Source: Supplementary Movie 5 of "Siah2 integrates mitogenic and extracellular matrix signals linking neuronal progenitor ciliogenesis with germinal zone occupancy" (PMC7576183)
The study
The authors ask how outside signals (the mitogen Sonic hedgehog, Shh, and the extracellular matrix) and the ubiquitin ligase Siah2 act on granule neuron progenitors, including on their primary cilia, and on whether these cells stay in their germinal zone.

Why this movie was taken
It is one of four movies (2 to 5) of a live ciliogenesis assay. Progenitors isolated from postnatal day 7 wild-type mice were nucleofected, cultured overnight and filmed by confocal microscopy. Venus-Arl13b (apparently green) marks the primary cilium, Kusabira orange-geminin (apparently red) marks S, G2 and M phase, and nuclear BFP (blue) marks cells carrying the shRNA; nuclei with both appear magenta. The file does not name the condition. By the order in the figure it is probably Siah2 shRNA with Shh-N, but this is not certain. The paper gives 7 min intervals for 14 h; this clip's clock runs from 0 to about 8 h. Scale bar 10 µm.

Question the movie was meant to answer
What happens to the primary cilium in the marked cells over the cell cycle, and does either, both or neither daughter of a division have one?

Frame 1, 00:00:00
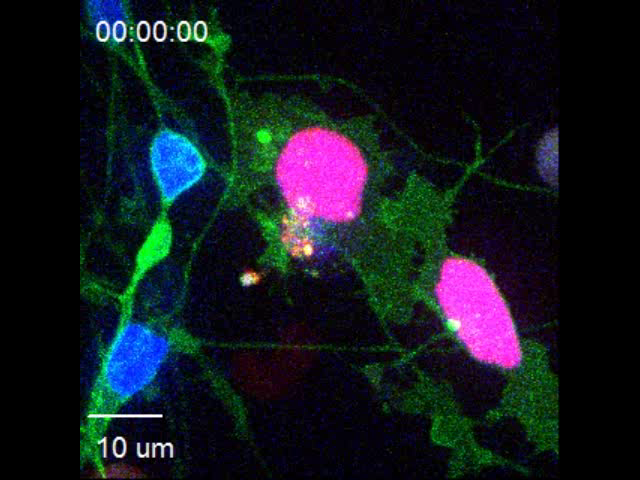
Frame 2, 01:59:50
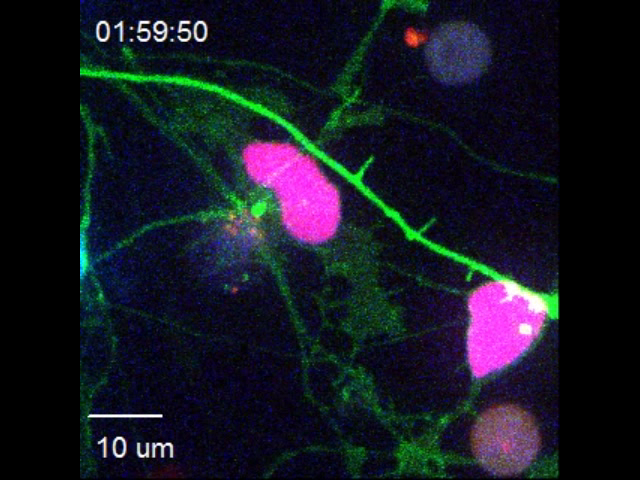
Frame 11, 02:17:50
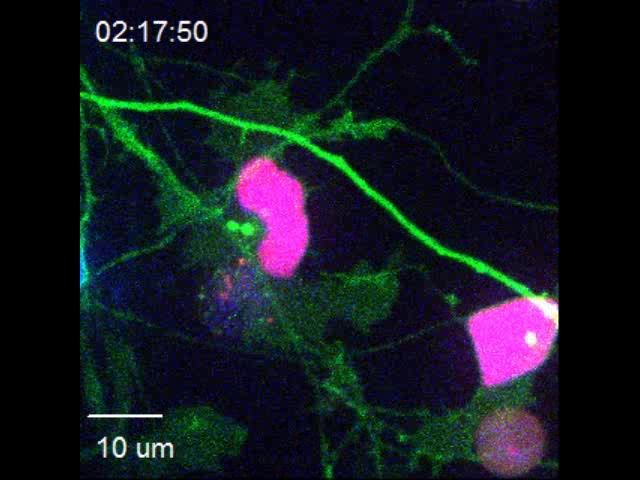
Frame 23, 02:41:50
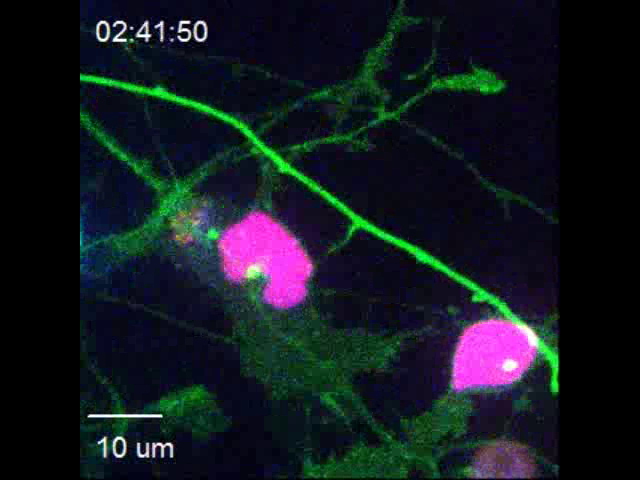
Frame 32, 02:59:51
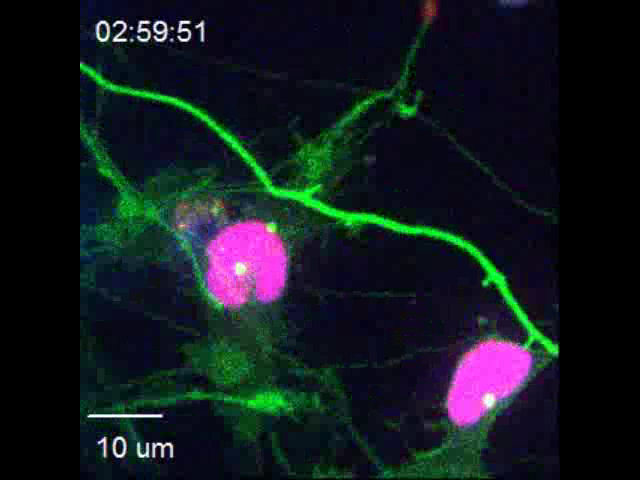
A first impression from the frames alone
One Arl13b focus becomes two, which separate about 30 min before envelope breakdown. Seen: one focus at 01:59:50, a joined pair at 02:05:50, about 7 µm apart by 02:35:51. One spot then stays in the nuclear cleft while the other travels round to the opposite shoulder by 02:59:51. Established: centrosomes separate along the envelope in G2 or prophase, but only the mother centriole normally bears a cilium. Inference: both centrosomes may carry Arl13b membrane, with only one moving, or a ciliary fragment may be moving over the nucleus.

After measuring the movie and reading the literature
Cilium marker splits in two before one division
In one of seven dividing mouse cerebellar progenitors examined, a single spot of a cilium-membrane marker became two spots that moved apart around the nucleus about 40 minutes before the nuclear envelope broke down; whether the spots sit on centrosomes was not tested.

What cannot be settled comes first. The proposed cause, two separating centrosomes that both carry ciliary membrane, needs a centriole marker, and this movie has none. The event was seen in 1 of 7 dividing cells across four movies.

The observation itself holds. A single Arl13b focus beside a bent, geminin-positive nucleus is seen at 1:59:50. Six minutes later it is a bridged dumbbell, 2.3 um between maxima. It stays so for three images, closes up to one short rod at 2:23:50, then opens: 4.7 um at 2:29:50 and 6-7.5 um until geminin spills from the nucleus at 3:05:50. These are separate images 6 min apart, not repeated frames. Doubling is first seen about an hour before envelope breakdown and lasting separation begins 36-42 min before it, earlier than the reader's 30. One focus stays in the nuclear cleft; the other travels roughly 11 um round the nucleus.

Timing and path suit separating centrosomes, and at division one focus lies in each half of the cell. I give this reading about 45%, with two true cilia less likely still. Several measurements go against it. The pair re-merged once. The foci are unequal in several images. In the rounded cell both lie on one side; at cleavage the upper one is beside the furrow, not at the far pole. Half an hour later both are nearest the lower daughter, and by 4:17:50 a free rod lies outside the cells. A cilium cut in two, with a fragment moving without a centriole, is nearly as likely (about 40%). Arl13b bodies pinch or multiply in other cells here: a brief dumbbell in Movie 4 and unequal extra foci in a Movie 2 daughter.

The event did not repeat. Five divisions in Movies 2-4 and the neighbouring cell in this movie showed one dominant focus or rod; only two of the five were checked by the detector, and a faint second dot cannot be excluded in one. With one cell and an unnamed condition, nothing can be said about Siah2.

The source paper's Fig. 5 scores cilia in daughters after division; the passages read do not mention splitting, and its Siah2 example is another cell. The nearest paper opened, PMC6251972, shows one Arl13b cilium persisting until shortly before mitosis. A second cilium from the daughter centriole is reported in endothelium, in G0/G1 and not G2/M. What remains new is one cell with two separating foci. Centrin, Cep164 and Arl13b imaged together in late G2 would decide it.

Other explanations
1. Scission of one cilium, one fragment or vesicle moving without a centriole (about 40%). For: bridged dumbbell that re-merges; later position beside one daughter and a free rod; dumbbells or extra foci in other cells (Movie 4 f197, Movie 2 daughter f86-107); shedding and scission are published (PMC6699714, PMC6251972). Against: both parts persist for over 1.5 h and move apart at the stage when centrosomes do. Untested: centriole marker.
2. An Arl13b body from a neighbour or debris touching the cell (about 8%). For: neighbouring process and granular dying cell alongside. Against: green only, bridged to the first focus, follows the rounding cell.
3. Extra centrosomes, or two cilia overlapping all along (about 5%). For: the focus at 1:59:50 is already slightly elongated, and the previous 2 h are missing. Untested.
4. Display or repeated-frame artefact (under 2%). Against: separate images at 6 min steps show it. Distances are projected or single-plane, so side-of-cell statements are limited.

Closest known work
Nearest, opened: PMC6251972, live Arl13b plus Fucci. A single cilium persists into S/G2 and is lost shortly before mitosis; ciliary scission described; Paridaen 2013 cited for Arl13b remnants marking the mother centriole. Left as new: two Arl13b foci separating before envelope breakdown, in one granule neuron progenitor.
PMC10657992 (opened): second cilium from the daughter centriole in brain endothelium, G0/G1, none seen in G2/M; fixed cells.
PMC3491994 (opened): one daughter ciliates first in neural tube.
PMC11670249 (opened): granule cell progenitors are said to resorb cilia before mitosis.
PMC6699714 (keyword passages opened; claim from the abstract): cilium loss mostly by shedding.
Not opened, search openings only: PMC4545512 (Nek2-Kif24), PMC7044459 (centrosome linker), PMC7252506 (Arl13b particle in differentiating neurons). Paridaen 2013 itself was not found.

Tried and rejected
Signal conservation (one focus halving) was abandoned because pixels are clipped. An automatic peak list was swamped by neurites, so positions were picked from local maxima and checked by eye. The compact-focus detector run on Movies 3 and 4 gave one main focus per cell, plus small background hits, most at rounding; it was run on only 2 of 5 comparators. The second Movie 5 cell showed one bright focus and diffuse patches. Fig. 5b does not show this cell. A link to Siah2 or Pifo cannot be tested: condition unnamed, one cell.

